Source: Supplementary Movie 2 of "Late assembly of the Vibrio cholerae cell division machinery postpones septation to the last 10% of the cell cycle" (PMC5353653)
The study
The authors tag division proteins of V. cholerae, a comma-shaped bacterium with two chromosomes, and use snapshots and time-lapse fluorescence microscopy to follow where they are during the cell cycle.

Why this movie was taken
To compare two division proteins in the same cell. The strain (N16961) makes FtsZ-RFPT (red; FtsZ is a tubulin homologue that forms the Z-ring), from an arabinose promoter in addition to untagged FtsZ, and FtsK-YGFP (green; FtsK is a DNA-transporting membrane protein), in place of normal FtsK. Cells are on an agarose pad at 30 °C with cephalexin (10 µg/ml), which blocks cell wall constriction but not chromosome replication and segregation. Without the drug the generation time is about 80 min. The frames show two views, red signal above and green below, apparently of the same cell; the dark cell on blue is probably the brightfield image in false colour. The matching figure gives one frame every 4 min; no clock or scale bar is visible in the two frames checked.

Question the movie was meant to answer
Where and when does each protein appear along the cell, and how do the two compare?

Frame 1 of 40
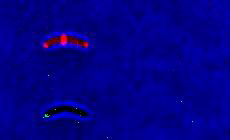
This curved Vibrio cholerae cell has to copy and separate two chromosomes before it splits. FtsZ, a cytoplasmic GTPase, polymerises under the membrane into the Z-ring, which in bacteria generally forms the platform for the other division proteins. FtsK is anchored in the membrane by its N-terminal part, while its motor domain pumps DNA and helps clear the chromosome termini from the closing septum. Cephalexin inhibits septal wall synthesis, chiefly through FtsI (PBP3) in other bacteria, so the cell should keep growing without constricting. That leaves time to ask whether FtsK joins the FtsZ site at once or only later.

At the start the two proteins occupy different places. FtsZ-RFPT already forms a band across the cell close to its middle, as expected of a Z-ring, with weaker foci at both poles and a dim pool between them. FtsK-YGFP shows no enrichment at that band; its clearest signal is a small cluster at one pole. The isolated specks elsewhere also occur outside the cell, so they are probably detector noise. The polar FtsK is probably left over from the previous division, marking the newer pole. FtsZ therefore appears to be at midcell before FtsK, although a weak FtsK signal there could be missed.

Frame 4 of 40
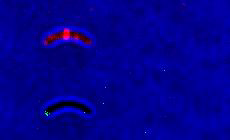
FtsZ keeps its ring near midcell while becoming less concentrated at the poles, and FtsK still has not joined it. The FtsZ-RFPT band looks broader for one frame but is compact again in the next, so only its persistence counts. Both polar foci are weaker by the end, with the one opposite the FtsK pole dimming earlier. In other bacteria, FtsZ subunits exchange between the ring and the cytoplasm within seconds, so polar FtsZ could be dispersing and feeding the ring. Since the band stays bright, uniform bleaching alone is an unlikely explanation, though saturation at the band could hide some loss.

FtsK-YGFP flickers but stays at the same pole, with no midcell cluster. That strengthens the case that a Z-ring is not enough to bring in FtsK at once. If frames are 4 min apart, about 12 min have passed. The cell has already lengthened by about a tenth and shows no constriction, so it is growing normally under cephalexin.

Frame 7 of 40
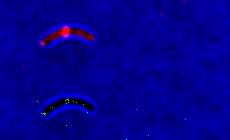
FtsK is probably starting to join the Z-ring site. A few FtsK-YGFP spots appear at midcell, vanish in the next frame, then return as a larger cluster at the FtsZ band, with scattered spots along the cell body. The match with the ring argues against pure noise, but one gap and one stronger return make this a tentative arrival. In E. coli, FtsK needs FtsZ and early partners such as FtsA and ZipA, so the lag could reflect the ring maturing. FtsK also remains at its original pole, so these frames do not show whether the midcell molecules came from there or were newly made.

FtsZ-RFPT keeps its compact ring, and foci are visible again at both poles. That weakens my earlier idea that polar FtsZ was dispersing into the ring; the dimming was probably fluctuation. The cell has lengthened by roughly a tenth without constricting, so growth continues under cephalexin.

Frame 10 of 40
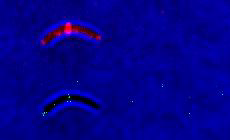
FtsK has now settled at the Z-ring site. FtsK-YGFP stays enriched at the FtsZ band in every frame since the last note, at a low and nearly constant level, so the tentative arrival was real and the earlier gap was probably weak signal near the detection limit. By the end its spots spread across the cell's width at the band, as expected if FtsK lines the membrane as a ring, though so few spots cannot prove it. At 4 min per frame, FtsZ would have held this site for over 20 min before FtsK stayed there, which fits stepwise assembly.

The polar FtsK cluster persists alongside the midcell one, so the old pool has not simply emptied into the new site; new synthesis or recruitment from dispersed membrane FtsK could supply it. FtsZ-RFPT keeps its ring and fluctuating foci at both poles. The cell has lengthened by about 13%, with no constriction, and the ring lies somewhat nearer the FtsK-marked pole.

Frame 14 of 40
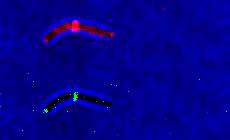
FtsK is now accumulating quickly at the Z-ring site. The few FtsK-YGFP spots at midcell become a bright cluster between one frame and the next, then grow into a band across the cell's width at the FtsZ position. This supports a membrane-lining FtsK ring, although a cut-off in the display could make the rise look steeper than it was. In E. coli, FtsK joins upstream of FtsI, so blocking septal synthesis with cephalexin should not stop this step. At 4 min per frame, the strong build-up comes over 40 min after the first view of the Z-ring.

Polar FtsK remains visible and does not fade as midcell fills, so direct transfer from the pole is still unlikely to be the main source. FtsZ-RFPT holds its ring. The cell lengthens by about 15% with no constriction, and both sides of the ring lengthen, so the ring keeps its slightly off-centre position.

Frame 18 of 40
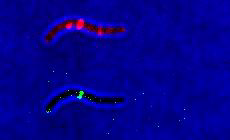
The cell is starting to assemble FtsZ at new sites while its first ring is still in place. FtsZ-RFPT gathers diffusely along both arms, and in the arm away from the FtsK-marked pole a patch has hovered near mid-arm since the first frame of this interval. By the end it sharpens there into a weak band, where a daughter cell's next ring would be expected, and a stronger focus forms in the other arm. In *V. cholerae*, SlmA bound to DNA restrains FtsZ assembly over the nucleoid, so continued chromosome segregation has probably freed these sites. The stronger focus lies much closer to the old ring than to its pole, and could instead be FtsZ shed from it. Both are sharp in only one frame, so their stability is untested.

FtsK-YGFP stays concentrated at the original ring. A few spots fall near the stronger focus, but similar spots occur elsewhere in the cell and none form a cluster, which would repeat the FtsZ-first order. Polar FtsK flickers and looks weaker in the last two frames, so some redistribution is possible. The cell lengthens by nearly another fifth without constricting.

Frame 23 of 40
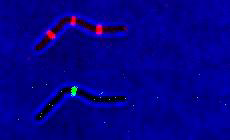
The cell has now built a Z-ring in each future daughter half while keeping the original one, and the first traces of FtsK are reaching the new rings. FtsZ-RFPT is unsettled at first: the band in the arm away from the FtsK-marked pole fades and returns, while the focus beside the old ring reappears farther out in two successive frames. Both are then compact, persistent bands, one near mid-arm and the other somewhat nearer the FtsK-marked pole than the old ring. Whether that FtsZ moved outward or reassembled there is unclear. The polar foci and diffuse pool dim and the old ring narrows, suggesting that a shared FtsZ pool is redistributing. Continued chromosome segregation probably opened these sites despite cephalexin.

FtsK-YGFP remains a dense band at the old ring even as FtsZ narrows there. Sparse spots coincide with both new rings one frame after the FtsZ bands become compact and are weaker again in the last frame, so this is a tentative arrival on rings already rich in FtsZ, as at the first ring. FtsK's polar cluster has largely gone, so some transfer is possible. The cell lengthens by another fifth without constricting.

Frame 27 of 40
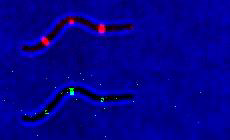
The cell is drawing FtsZ down at its original site and clearly loading FtsK onto the two new ones. Old-ring FtsZ-RFPT falls from a cross-cell band to a smaller, dimmer focus, while both new rings stay strong, which fits FtsZ subunits being redistributed. The focus could mimic a closing ring, but the outline shows no constriction, so partial loss or a change of focus fits better, and a few frames cannot show whether the loss will last.

FtsK-YGFP at the old site also declines, by about a third, yet still forms a band across the cell. As it does, small FtsK clusters recur at both newer FtsZ bands in the last three frames, too consistently for noise. The signal summed over the three sites ends close to where it began, so some FtsK may be passing from the old ring to the new ones, although new synthesis or dispersed membrane FtsK could also supply them and the display threshold makes the sums rough.

These clusters become clear some 16 min after the FtsZ bands became compact, if frames are 4 min apart, repeating the delay seen at the first ring. The cell lengthens by roughly 20%.

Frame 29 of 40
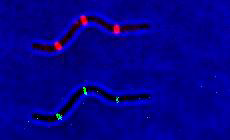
The cell has rebuilt FtsZ at its original division site. Old-site FtsZ-RFPT stays a weak focus for one more frame, then returns as a bright cross-cell band while both newer rings stay strong. Its signal doubles within one frame, which fits FtsZ subunits exchanging rapidly between rings and cytoplasm, though a focus change at the bend could contribute. With no constriction at all, the small focus was not a closing ring.

FtsK-YGFP never left the old site while FtsZ was low, but its band is now thinner, with about half the signal it had before the newer rings began to load, and it does not rebound with FtsZ. Remaining division proteins there may have helped FtsZ reassemble.

FtsK is now established at both newer rings. Its clusters grow in the next frame; the one in the shorter arm stays large, while the other shrinks back somewhat, so loading is uneven. FtsK now matches FtsZ at all three sites, after its delay, and is shared among them rather than concentrated at the oldest.

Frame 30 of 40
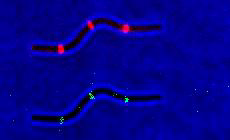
The cell keeps all three division sites, each carrying both proteins, while it elongates between them. FtsZ-RFPT remains a compact band at each site. The rebuilt original ring has therefore lasted, although it looks slightly smaller than the two newer ones, a difference within its recent variation.

FtsK-YGFP still lies at every FtsZ band, but its balance has reversed: the cluster in the shorter arm is now sparse, while the one in the longer arm is denser. My earlier reading of uneven loading was therefore too strong; most of that difference is probably signal fluctuation near the display threshold. FtsK at the old site is more dispersed but still spans the cell, so this is not clear evidence of loss.

The cell lengthens by roughly 5–10% with no constriction, and all the segments between rings and poles lengthen. This fits side-wall synthesis continuing despite cephalexin, carrying the rings apart while they keep their relative positions.

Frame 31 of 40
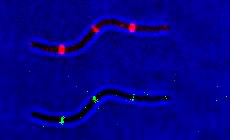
The original Z-ring is again the weakest of the three, while FtsK holds its place there. FtsZ-RFPT at the old site shrinks from a cross-cell band to a smaller, dimmer focus, as both newer rings stay strong. After the earlier loss and rebuilding, this suggests the old ring is less stable, perhaps because it competes with two newer sites for a shared FtsZ pool. One frame cannot separate that from a focus change on the slanted part of the cell, and the outline shows no constriction there.

FtsK-YGFP at the old site is compact and bright, so its retention still does not track the amount of FtsZ. At the newer rings the balance flips again: FtsK is dense in the shorter arm and reduced to a few spots in the longer one, although FtsZ is steady at both. That supports signal fluctuation rather than a lasting difference in loading. The cell lengthens by about 5%.

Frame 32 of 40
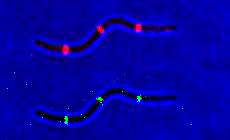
The cell keeps both proteins at all three division sites, and the original ring is holding on rather than being lost. FtsZ-RFPT there recovers from a thin, dim focus to a fuller, brighter one, so the latest dip does not show steady disassembly. My suggestion that this ring is less stable rests on repeated dips, and focus changes on the slanted part of the cell could still explain them. FtsZ subunits moving between the rings and a shared pool could also do so.

FtsK-YGFP is dense at all three sites at once. In the longer arm it returns from a few spots to a compact cluster without any matching rise in FtsZ, while the shorter arm keeps its cross-cell band. That further supports signal fluctuation near the display threshold, not FtsK leaving and reloading.

The cell lengthens only a few per cent, close to measurement error, and no site constricts, as expected with septal synthesis blocked.

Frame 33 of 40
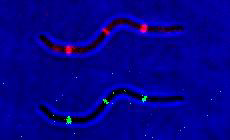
The cell may be starting to spread FtsZ beyond its three rings, into the stretches between the newer rings and the poles. Diffuse FtsZ-RFPT becomes clearer on the poleward side of the shorter-arm ring and along the outer part of the longer arm, while the old ring falls back to a small, dim focus and the shorter-arm ring looks somewhat smaller. That fits subunits moving from rings into a shared pool. Diffuse FtsZ in the arms also preceded the two newer rings, so this could foreshadow another round of assembly, but one frame cannot separate it from fluctuation.

FtsK-YGFP remains at all three rings, densest in the shorter arm, and forms no cluster where the diffuse FtsZ lies. At the old site it is smaller but still crosses the cell, within its usual flicker, so it again outlasts a dip in FtsZ. The cell lengthens by a few per cent and bends more at the shorter arm's end, without constricting.

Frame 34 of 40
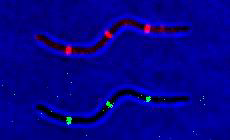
The cell may be taking a first step toward a fourth FtsZ site, in the outer part of the longer arm. FtsZ-RFPT that was diffuse there now forms a faint cross-cell band about a third of the way from the newer ring to the pole, with weaker signal farther out. An early focus beside the old ring was similarly off its final position before that arm's ring settled, so this may be a transient assembly. In the shorter arm the poleward patch thins out and a faint polar focus appears, so FtsZ there is still shifting.

The old Z-ring recovers again while the other two stay strong, so the extra FtsZ need not come at its expense. FtsK-YGFP stays at all three rings, fuller at the old site, with no cluster at the faint band, as expected if FtsZ comes first. The cell lengthens by about 5% without constricting.

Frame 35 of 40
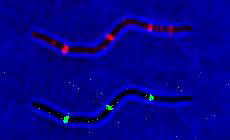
The cell is now probably building additional FtsZ sites in the outer parts of both arms. In the longer arm, the faint band gives way to a stronger cross-cell band farther out, about midway between the newer ring and the pole. The first position therefore looks transient, as with the first assembly beside the old ring, although one frame cannot tell outward movement from reassembly. A weaker focus appears poleward of the shorter-arm ring. As the cell elongates and its chromosomes separate, new DNA-poor gaps probably permit assembly there.

FtsZ-RFPT at the longer-arm ring falls by nearly half, with signal strung between it and the new band, so FtsZ may be shifting from that ring; the other two rings dim less. FtsK-YGFP stays clustered at all three rings, including the dimmed one, and forms no cluster at the new sites, again consistent with FtsZ first. The cell lengthens by about 5%, at its usual pace, and the segments between rings lengthen without constricting.

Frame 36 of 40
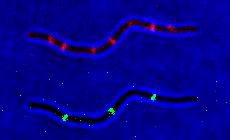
The cell now shows the layout that a whole new round of Z-ring assembly would need. FtsZ-RFPT forms a focus or short band in each of the four segments marked off by the three older rings and the poles, making seven sites in this frame. The diffuse FtsZ between the older rings has sharpened into two of these, while the outer two continue from the last frame. Going from one site to three and then seven would fit chromosome cycles continuing under cephalexin, each probably opening new DNA-poor gaps, but one frame cannot show that the weak new foci will last. At 4 min per frame, they come about 70 min after the previous round began, close to one doubling of the cell's length.

The original and shorter-arm rings lose a third or more of their FtsZ, as expected if all sites share one pool, while the longer-arm ring recovers only slightly. FtsK-YGFP remains compact at only the three older rings, again placing FtsZ first. The cell keeps lengthening by about 5%, and no site constricts.

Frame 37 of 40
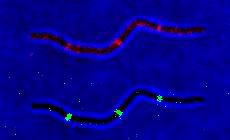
The cell has not kept the seven-site pattern, and FtsZ now spreads out of even its established rings. Most of the extra FtsZ-RFPT foci dissolve into diffuse or strung-out signal along the segments. The focus between the old ring and the shorter-arm ring is lost, while its counterpart on the other side survives only as a blurred patch. These were probably unstable early assemblies, like those seen before the second-round rings settled. Both newer rings lose about half their signal, and the shorter-arm one breaks into weak spots. The original ring, rising only slightly, is left as the brightest, too small and brief a change to show that it gains at their expense. The cell's total FtsZ signal does not fall, which fits FtsZ moving from rings into a shared pool, though part of the blur could be focus.

FtsK-YGFP stays compact at exactly the three older sites, even where FtsZ has thinned most, and ignores the unsettled assemblies. It therefore marks established sites more steadily than FtsZ does. The cell lengthens by a few per cent, and no site constricts.

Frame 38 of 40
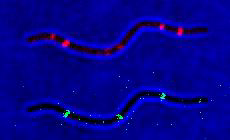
The cell is again concentrating FtsZ into bands poleward of both newer rings. The FtsZ-RFPT strung along the outer longer arm condenses within one frame into a cross-cell band as bright as an established ring, and a smaller focus forms in the outer shorter arm. Their return near earlier attempts suggests these regions repeatedly permit assembly, probably as DNA-poor gaps, though neither has yet proved stable. Between the older rings, the longer-arm patch disappears and only a diffuse one remains beside the old ring, so that assembly is less settled.

Both newer rings recover compact FtsZ, while the original loses more than half its signal and goes from brightest to weakest. Its lead last frame was therefore brief; a shared pool shifting between sites fits, although focus could contribute.

FtsK-YGFP still marks only the three older sites, sparser at the original one, and forms no cluster at even the bright outer band. No site constricts.

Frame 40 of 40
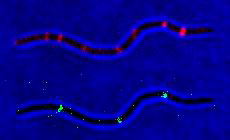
The cell ends the movie attempting a third round of FtsZ assembly, again without FtsK, while its original ring stays weak. The outer longer-arm FtsZ-RFPT band has stayed compact and bright for three frames, so this site is the most convincing new one. The outer shorter-arm focus fades, then returns as a thin band, and weak foci reappear between the original ring and each newer ring. This return of a seven-site pattern suggests that continued chromosome segregation repeatedly opens these sites, though the inner ones remain unproven. Meanwhile the shorter-arm ring thins and FtsZ at the original site remains a faint focus for a third frame, consistent with a shared FtsZ pool spread over more sites.

FtsK-YGFP stays clustered only at the three older sites, and weakens further at the original one. A few spots touch the bright outer band but are gone next frame, too little to call arrival. Across the two completed rounds FtsZ was there first and FtsK followed after a delay, then kept a cluster through FtsZ's dips. The cell lengthens by about 8% and never visibly constricts.

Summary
In *V. cholerae*, FtsZ polymerises into a Z-ring that recruits FtsK, a membrane-anchored DNA pump. Cephalexin blocks constriction, so this cell keeps growing, about fivefold over the movie. Times assume 4 min per frame; the length then doubles steadily every 66 min, near the expected generation time.

At 0 min FtsZ already forms a near-midcell ring while FtsK sits at one pole, probably left from the previous division, as seen in other *V. cholerae* cells (PMC4177673). FtsK flickers at the ring at 16 min, is present in every frame from 24 min and rises about fourfold between 36 and 52 min; polar FtsK largely fades by 76 min. FtsZ foci in both arms sharpen at 68 min and become two compact rings by 80 min. Sparse FtsK marks both at 84 min, clear clusters from 96 min and strong ones by 108 min, while FtsK at the original ring falls by half. FtsZ at the original ring dips and recovers repeatedly, then stays low from 148 min. From about 128 min FtsZ assembles, dissolves and reassembles at further sites, one of them bright by the end, while FtsK stays at the three older rings. Continued chromosome segregation probably opens these sites.

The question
The movie partly answers it. Both proteins use the same division sites, but FtsZ comes first: frame 1 shows FtsZ alone at midcell, frame 18 shows new FtsZ without FtsK clusters, frame 30 shows both at three rings, and frames 35 and 40 show outer FtsZ bands without FtsK clusters. FtsZ also occupies both poles early and forms unsettled assemblies; FtsK occupies one pole, then mature rings. The order holds in two rounds, with a third incomplete. The delay stays uncertain: the first ring predates the movie, and in the second round it is 4 to 16 min after the rings become compact, depending on whether sparse or clear FtsK counts. Weak FtsK may fall below display threshold, the bright outer band is followed for only 8 min, and this is one cell without constriction, so behaviour at closing septa is untested.

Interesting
FtsK holds its place when FtsZ spreads out of the rings. Between frames 34 and 37 FtsZ at the three rings falls by more than half while FtsK there barely changes. Other division proteins may anchor FtsK and help FtsZ return. The link is not absolute: at the original ring FtsK halves alongside FtsZ in frames 23–28 and falls again in frames 37–40. Confidence is moderate, since focus could cause some dips. Test with z-stacks, a third tagged division protein, and FtsZ depletion.

New FtsZ often first assembles nearer an existing ring than a pole (the focus in the FtsK-marked arm in frame 18, outer bands in frame 40), but the two second-round rings settled near mid-arm, one of them nearer the pole. The early positions may follow chromosome 1 termini, whose sisters separate late in *V. cholerae* (PMC4177673); in *E. coli*, SlmA-binding sites are more abundant toward the origin (PMC4117426). Confidence is low, as positions shift and no DNA is labelled. Test by labelling termini and nucleoids, and by deleting *slmA*.

FtsK persists at one pole for over an hour, fading only after midcell fills. It may be a slowly released leftover, with new synthesis supplying the rings, although bleaching could contribute. Confidence is low. Test by photoconverting polar FtsK and following it, with unconverted controls.

